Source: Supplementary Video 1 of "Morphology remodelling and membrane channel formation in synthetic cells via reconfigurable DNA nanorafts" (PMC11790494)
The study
The authors build cell-free synthetic cells from giant unilamellar vesicles (GUVs, DOPC lipid) and flat DNA origami rafts held on the membrane by cholesterol anchors. The rafts are designed to switch from nearly square (about 71 × 55 nm) to elongated (190 × 20 nm) when "unlocking" DNA strands are added. The authors test how the rafts and the vesicle affect each other.

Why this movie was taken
It compares two GUVs carrying square rafts. Left (a): unlocking strands added. Right (b): control, randomly sequenced DNA strands added. Confocal fluorescence; green is most likely the Atto488 dye on the rafts (the caption does not name the channel), so it marks raft-coated membrane. Single rafts are too small to resolve. According to the methods, such experiments were run at 40 °C at nearly constant osmolarity. The printed clock runs from 0 to 58 min; its zero relative to strand addition is not stated. Scale bar 10 µm.

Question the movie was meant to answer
Does adding unlocking strands affect the vesicle over time, and does this differ from adding random strands?

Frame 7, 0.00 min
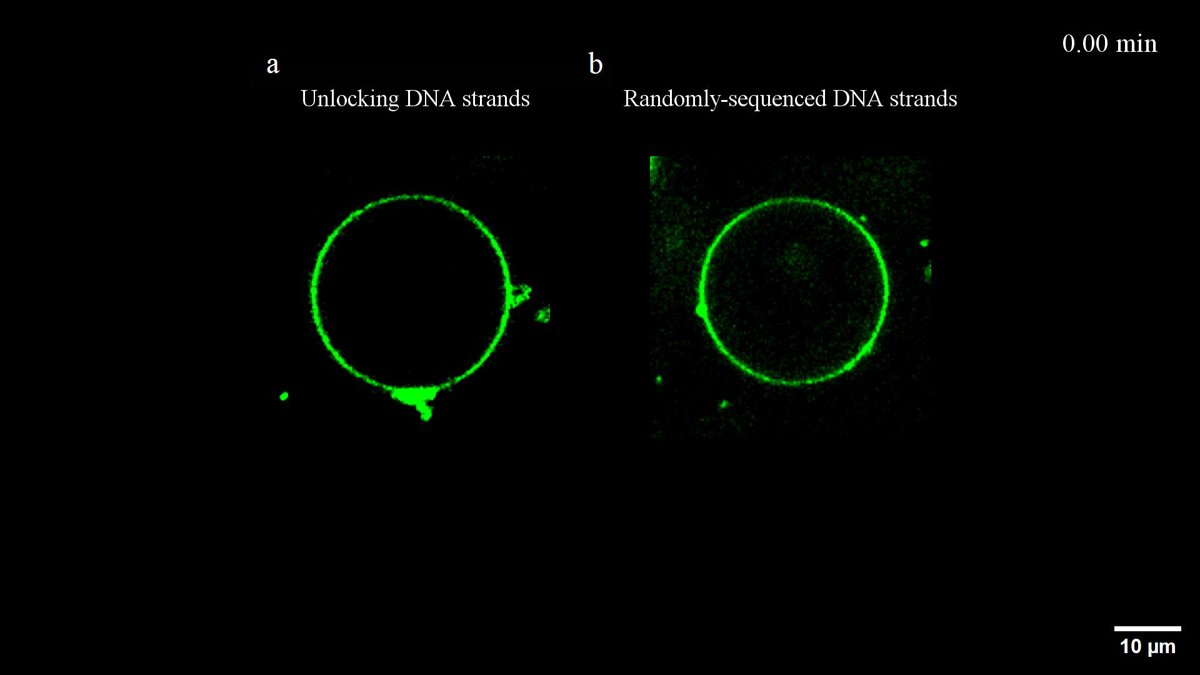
Each synthetic cell here is a giant vesicle: a single-component DOPC bilayer, fluid at 40 °C, enclosing an aqueous lumen and wearing a coat of DNA origami rafts. Cholesterol anchors sink into the bilayer and hold the rafts flat while leaving them free to diffuse, so the Atto488 signal (the probable label) reports where raft-coated membrane lies. The unlocking strands should hybridize with the rafts and drive them from near-square to long and narrow. Crowded, elongated rafts might then align, or press on the membrane and bend it. Random strands add similar DNA without the matching sequence, so they test whether shape switching itself matters.

At clock zero both vesicles, about 28 to 30 µm across, are smooth and round, as expected when membrane tension irons out the contour and little excess area is available. Rafts cover each contour continuously, with no resolvable domains; the dimmer top and bottom in both may reflect dye orientation relative to the laser polarization rather than fewer rafts. The vesicle given unlocking strands also carries bright clumps on its outer face, probably raft aggregates or lipid debris, and the control has a smaller one. These precede any change seen here, so they cannot be credited to unlocking. Neither membrane is visibly deformed yet.

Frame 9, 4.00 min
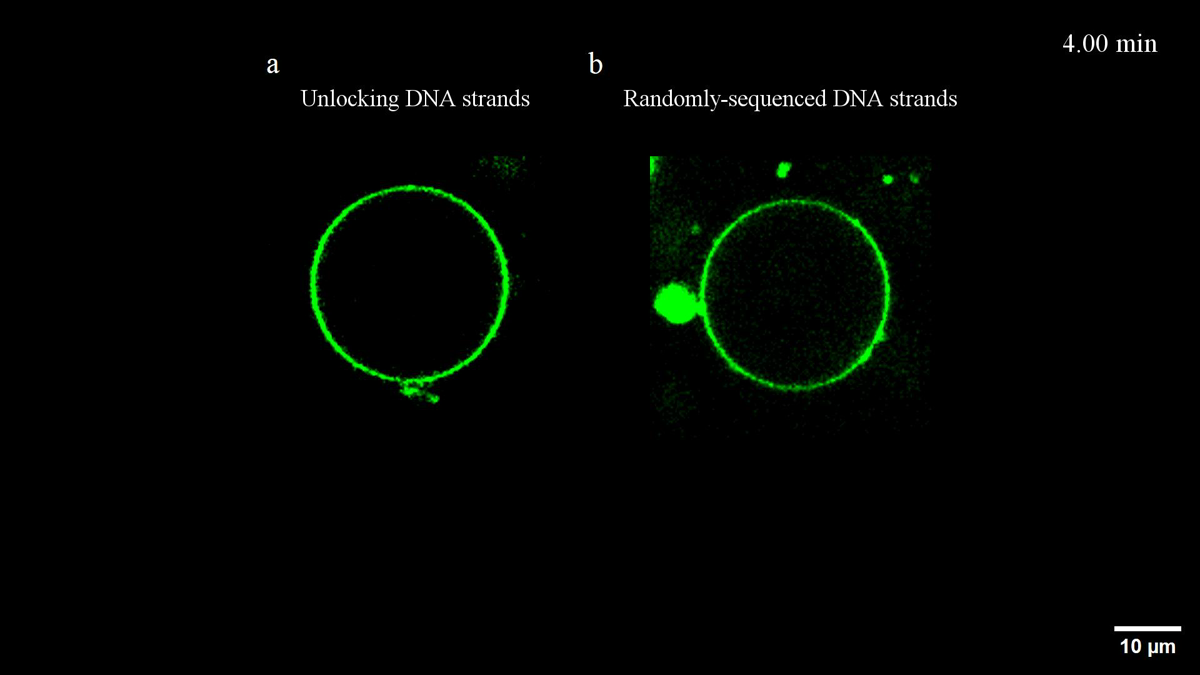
Neither vesicle has answered the added DNA with a visible shape change: both stay smooth, round and close to their starting diameters. This does not show that the rafts are still square. Single rafts are unresolved, and unlocking strands must still diffuse in, hybridize and elongate them. A nearly spherical vesicle also has little spare area, and because its lumen is nearly incompressible and water leaves slowly at constant osmolarity, early bending forces could be balanced by tension without showing.

In the unlocking sample, the side clump disappears and the lower one shrinks between 2 and 4 min, while the raft coat looks brighter and more even. The vesicle shifts slightly at the same time, so a changed focal plane or rotation probably explains this as well as aggregate loss or raft redistribution. Beside the control, a bright body about 6 µm wide, perhaps a raft-lipid aggregate, comes into view and then touches the membrane, without visibly denting it.

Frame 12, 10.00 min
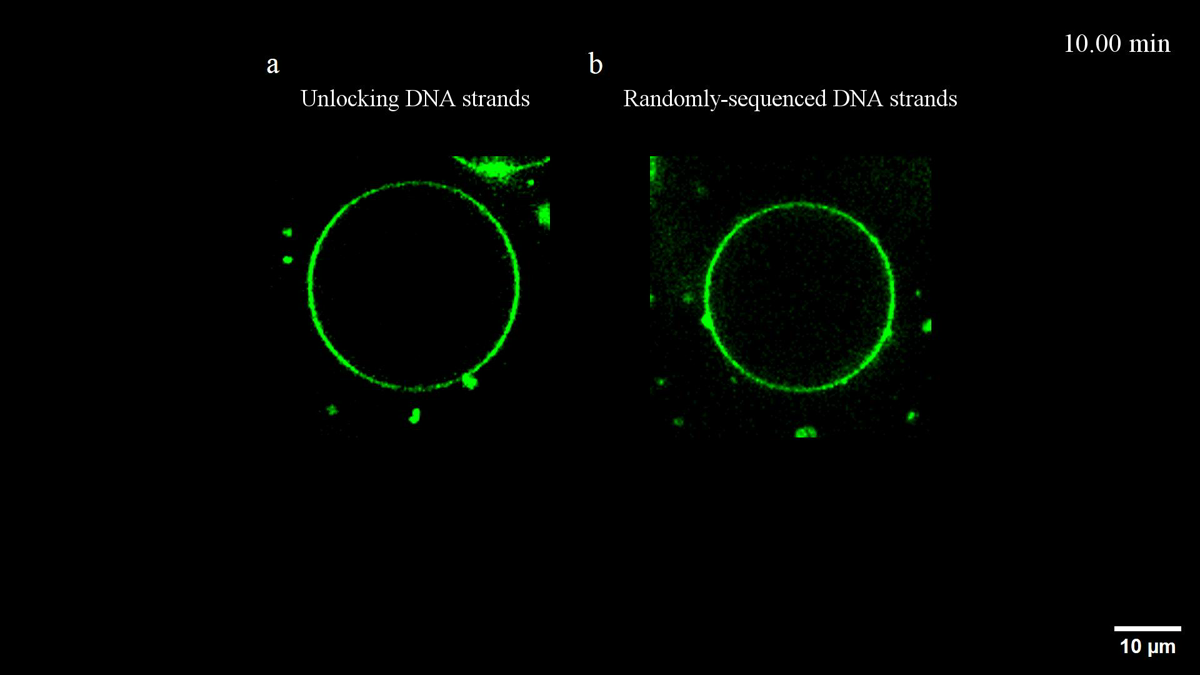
Neither synthetic cell has visibly deformed by 10 min: both contours remain smooth and continuous, so any rafts that have elongated are not yet bending the membrane at this resolution.

The vesicle with unlocking strands measures about 29 µm across through 8 min, then about 31 µm at 10 min. This is probably a section closer to its equator rather than growth. A neighbouring vesicle comes into view and the coat dims again at top and bottom in the same step, and a focal shift of roughly 5 µm would suffice. Real growth would require about 14% more membrane area, whereas lipid bilayers usually rupture after stretching by only several percent, and little hidden membrane is evident. This also favours a focal change as the cause of the earlier, more even coat.

The control stays near 28 µm. Its large neighbouring body fades from view without leaving a dent, so it has drifted away or out of the section, while a small clump remains on the membrane.

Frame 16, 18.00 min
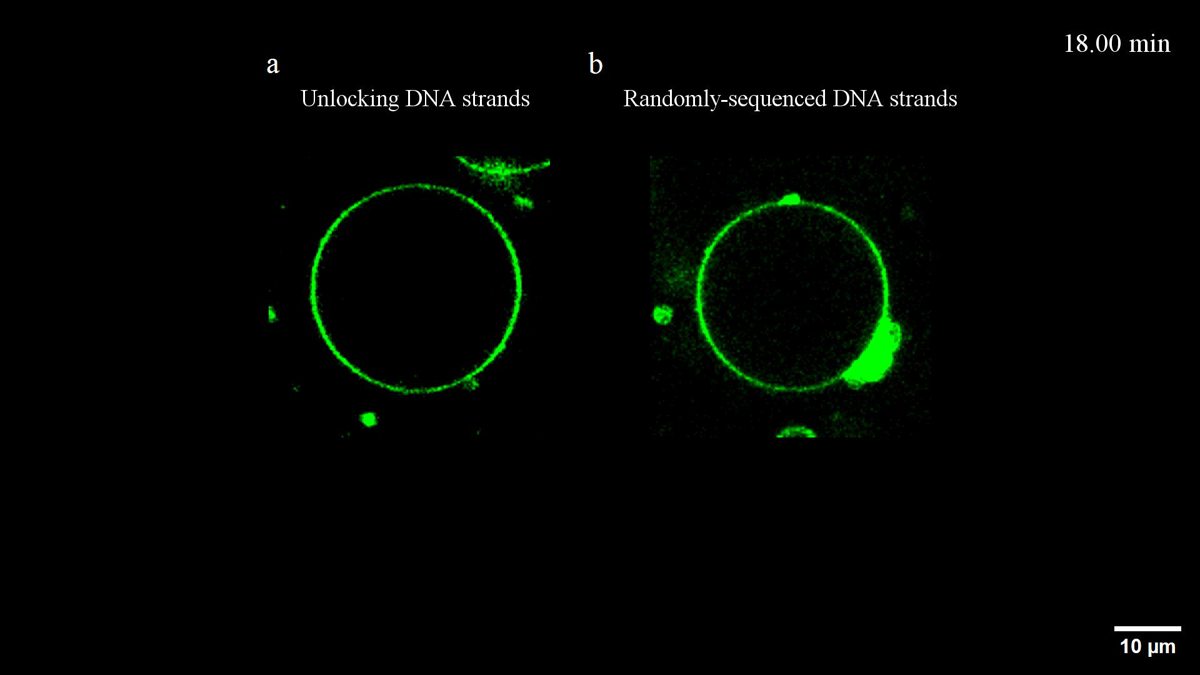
Neither vesicle bends or buckles by 18 min. The one given unlocking strands stays smooth, round and about 31 µm across from 10 min on, with a continuous raft coat, so any elongated rafts are still not reshaping it visibly.

The marked change is in the control, where material builds up on the outer face of one flank. A faint thickening at 12 min becomes a clump at 14 min and a larger mass at 16 min, with a separate bright body beside it. By 18 min that body is no longer separate and a cap about 12 µm long covers the site, so it probably docked and joined. Rounded outlines within the cap suggest small raft-coated vesicles or raft-lipid aggregates; exposed cholesterol anchors could make these sticky. A mass sliding into the section could also contribute. The membrane keeps its curvature beneath the cap, which argues for surface adhesion rather than budding, and because it occurs with random strands, such clumping cannot by itself signal raft switching.

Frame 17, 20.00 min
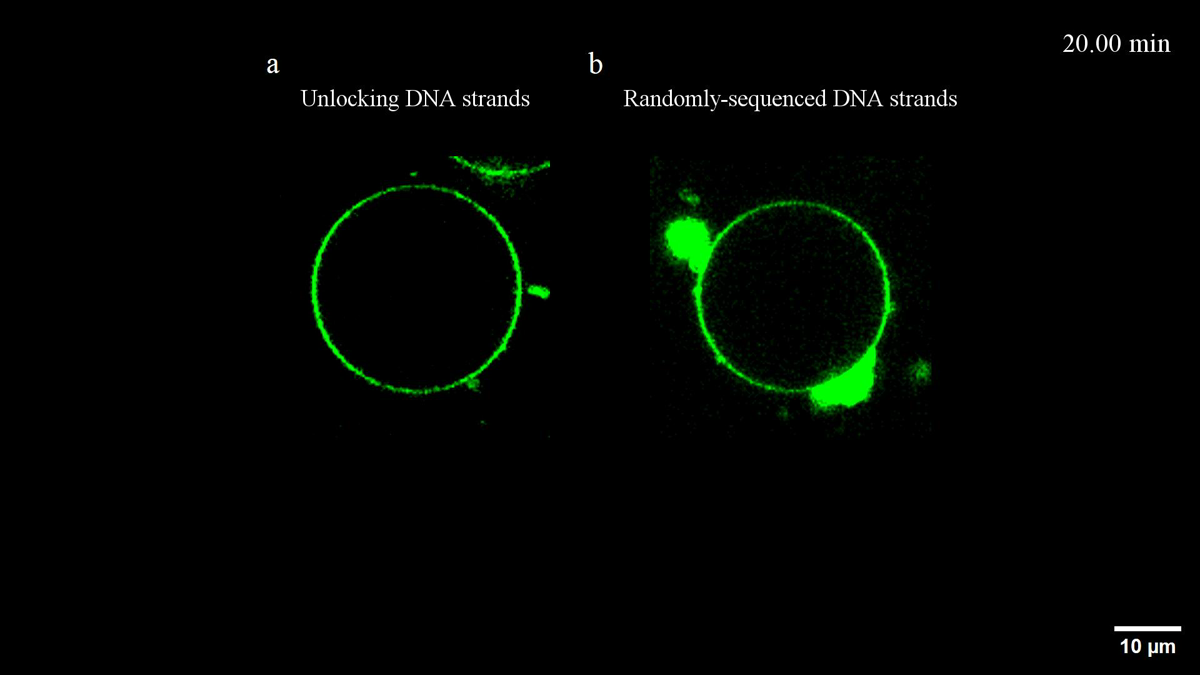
The vesicle given random strands gains a second large attachment while its own shape holds. A rounded raft-bright body, about 6 to 7 µm wide, now meets the flank opposite the cap through a narrower neck of bright material. A faint haze beside that flank at 18 min suggests it was already nearby, out of focus, so it probably drifted or settled into the section rather than growing from the membrane.

The earlier cap has shifted roughly 6 µm along the contour. The small clump at the top has gone without reappearing at a matching offset, so simple in-plane rotation cannot explain both. Sliding on the fluid bilayer, or tilting of the vesicle through the section, could. The membrane stays about 29 µm across, and outside the attachments, whose glare hides any local bending, its curvature is unchanged.

The vesicle with unlocking strands remains round, smooth and about 31 µm across; a small rod-like particle merely passes close by. Raft switching, if under way, still has no visible mechanical effect.

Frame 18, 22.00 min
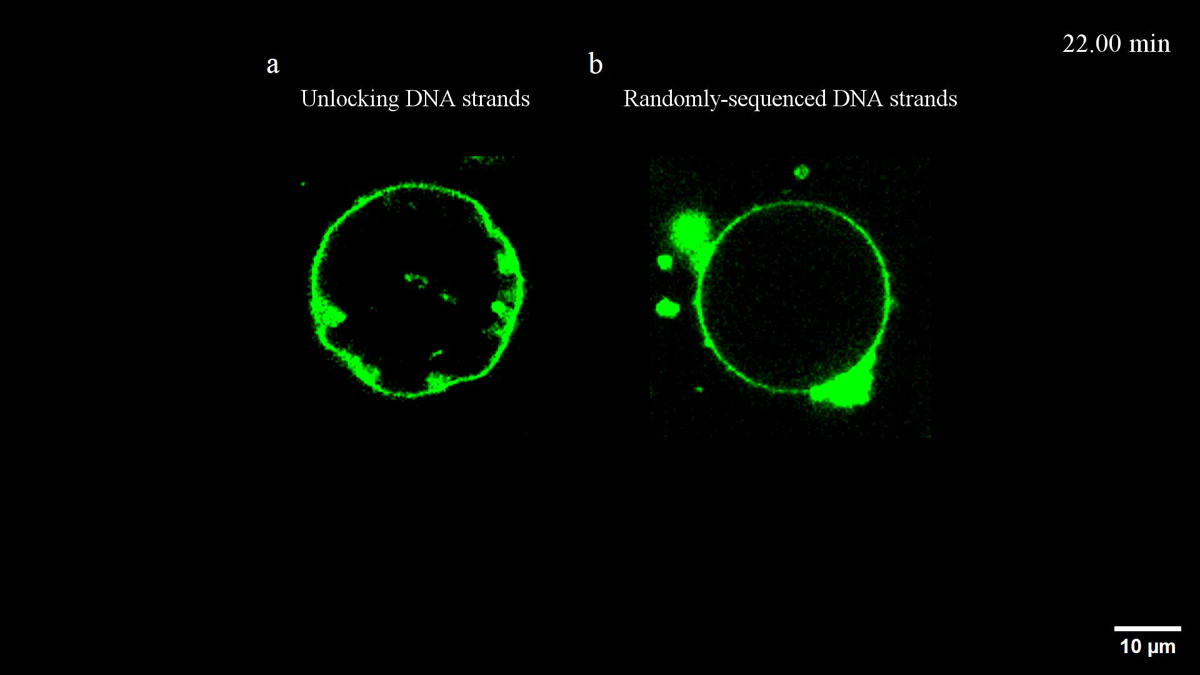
The vesicle given unlocking strands abruptly loses its round shape: within one 2 min interval its membrane flattens or dents on several flanks, and raft-bright masses project inward. Separate bright fragments in the lumen could be invaginations cut by the section or detached vesicles; one plane cannot distinguish them. The neighbouring vesicle also fades in this step, so the section may have moved, but no earlier view in either focal plane carried inner masses and changed focus alone would not dent a sphere.

Elongated rafts probably crowd, align and drive inward bending once enough have switched, producing a threshold-like buckling. Their position on the outer face fits this, since inward folds would carry the coat with them. The overall width is unchanged, about 31 µm, so the folds need membrane from a hidden reservoir, or the vesicle has lost lumen volume and extent above or below the section. Sudden osmotic stress is an alternative: raft-free POPC vesicles in a hyperosmotic bath form round inward buds of about 2 µm radius (PMC10859933). However, DOPC vesicles coated with an uncurved DNA origami did not change shape noticeably under a 10% osmotic rise (PMC5824810). Earlier notes assumed strands were present from clock zero, but they may have been added or arrived only recently.

The control stays round, about 29 µm across, with both outer attachments and new bodies nearby. This supports sequence-specific switching, though from one vesicle per condition.

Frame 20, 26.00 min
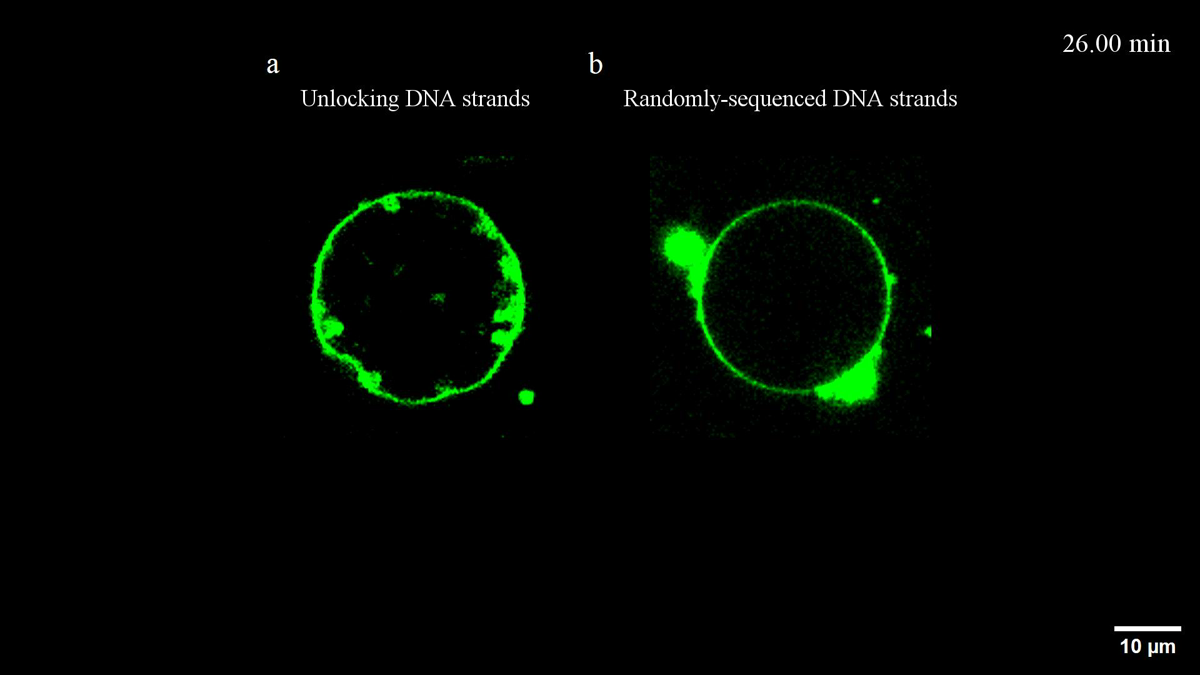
The vesicle given unlocking strands holds its deformation and remodels it, with no return to a smooth sphere. By 24 min several inward masses have become rounded buds about 2 to 3 µm wide, one with a dimmer centre, as expected if raft-coated membrane is folding into pockets. By 26 min the lower bud has faded to a low patch, while the top bud remains and the side flanks stay thickly folded. The lumenal fragments change place each time, so they may be mobile vesicles or fold tips crossing the section.

The outline is slightly rounder than at 22 min and still about 31 µm across. Excess membrane has probably moved from broad dents into compact buds, which elongated rafts could stabilize, although osmotic deflation can also leave lasting inward buds.

The control stays smooth and about 29 µm across despite its persistent outer attachments, so random DNA and adhering material have not visibly produced such folding.

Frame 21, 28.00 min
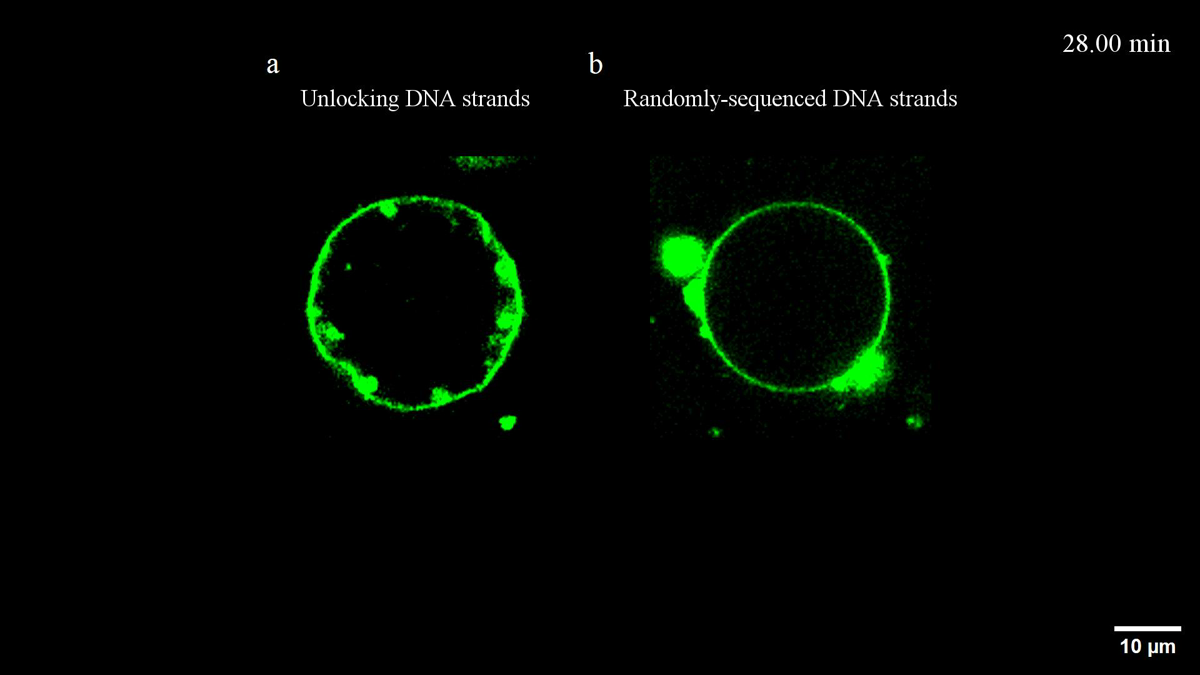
The vesicle given unlocking strands keeps its inward buds and now sorts its folded flank into more distinct ones. The thick, nearly continuous fold on the side facing the control resolves into two rounded buds about 2 to 3 µm wide with thinner coat between them, and nearby membrane flattens between blunt corners. The top bud and those on the lower and opposite flanks keep their places relative to the vesicle. Free objects this size on a fluid bilayer might wander several micrometres in 2 min, so a crowded raft coat probably hinders them.

The low patch at the bottom is a compact bud again at the same site, so its fading at 26 min was probably movement through the section rather than loss. Most lumenal fragments have left the plane. Width stays between 31 and 32 µm, so shape is changing without visible shrinkage.

The control remains smooth, about 28 to 29 µm across. Its round attached body now looks separated from the adhering wedge, supporting loose surface adhesion.

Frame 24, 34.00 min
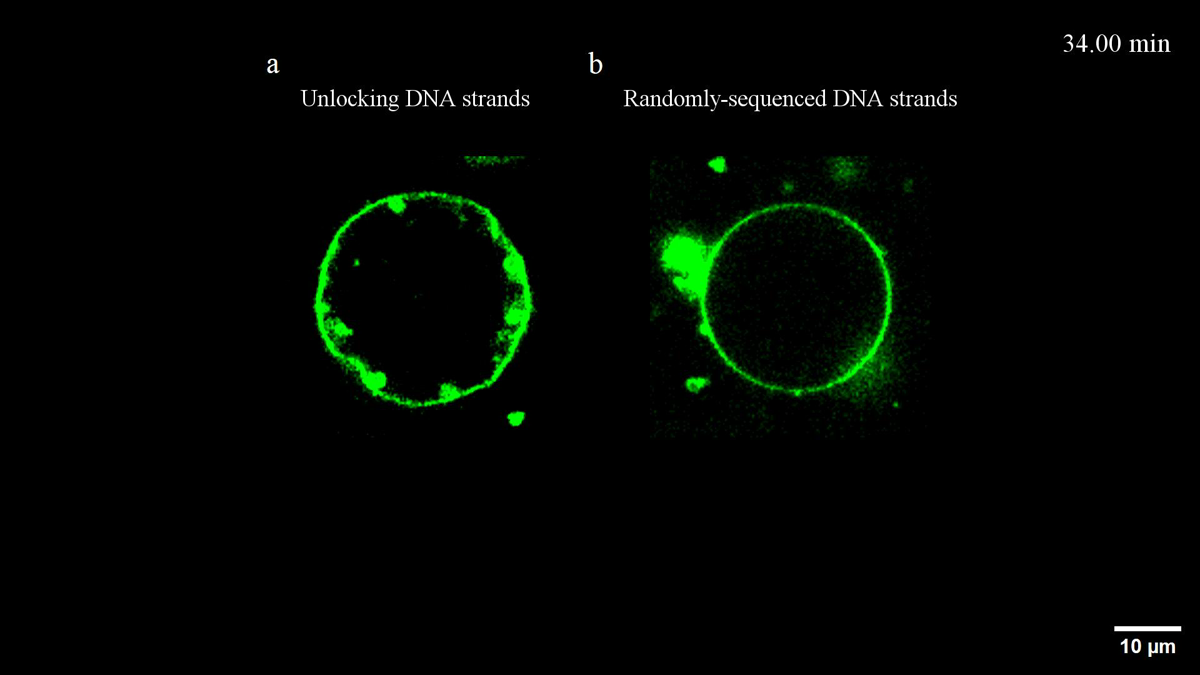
The vesicle given unlocking strands keeps its inward folds through 32 min, still between 31 and 32 µm across, so the deformation is long-lived. At 30 min the lower bud shows a dim centre, consistent with a hollow membrane pocket, and by 32 min the flank facing the control sends short projections inward. The main buds hold their angles around the contour while lumenal fragments change number and position, as mobile vesicles or fold tips crossing the section would.

The 34 min view is the 28 min image again, detail for detail and merely shifted, so one of the two times has no image of its own. It cannot show that the buds stayed unchanged for 6 min, and the true time of that bud arrangement is uncertain.

The control, whose views here are not repeated, loses its large cap from the section between 30 and 32 min, leaving only haze. The membrane there is smooth and continuous, still about 28 µm across, which supports loose outer adhesion. On the opposite flank, the round body and wedge merge into one mass by 32 min, probably by sticking together.

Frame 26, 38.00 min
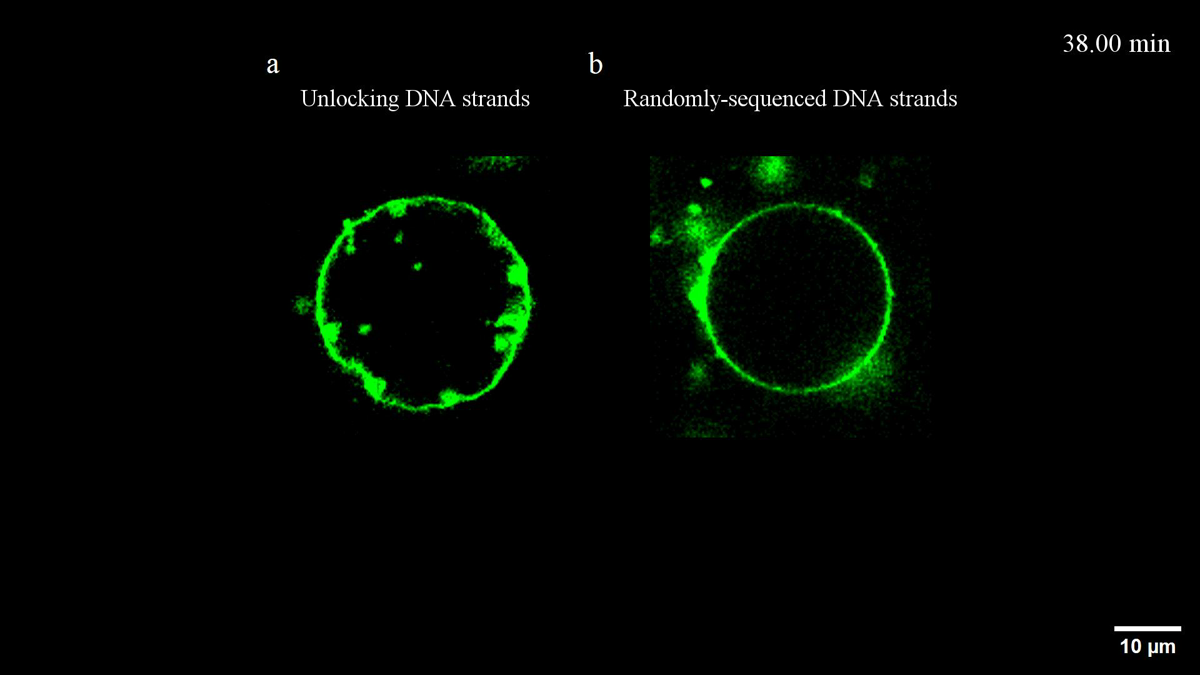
The vesicle given unlocking strands shows nothing new in this interval: its 36 and 38 min views are the 30 and 32 min images again, carried by the same shift as the repeat at 34 min. The apparent burst and thinning of lumenal fragments, the dim-centred lower bud and the short projections on the flank facing the control are therefore one short sequence shown twice. They still record real behaviour, with anchored buds between 31 and 32 µm of smooth coat span and finer folds rearranging between them over 4 min, but not at two separate times. A jammed coat of elongated rafts could pin the buds while neighbouring membrane stays fluid enough to remodel; how long it does so is not measured here.

The control is independently recorded and stays smooth, about 28 µm across. By 38 min its bulky outer body has left the section, leaving haze and a thin adhering plaque. It probably detached or moved out of plane; the membrane beneath shows no inward fold.

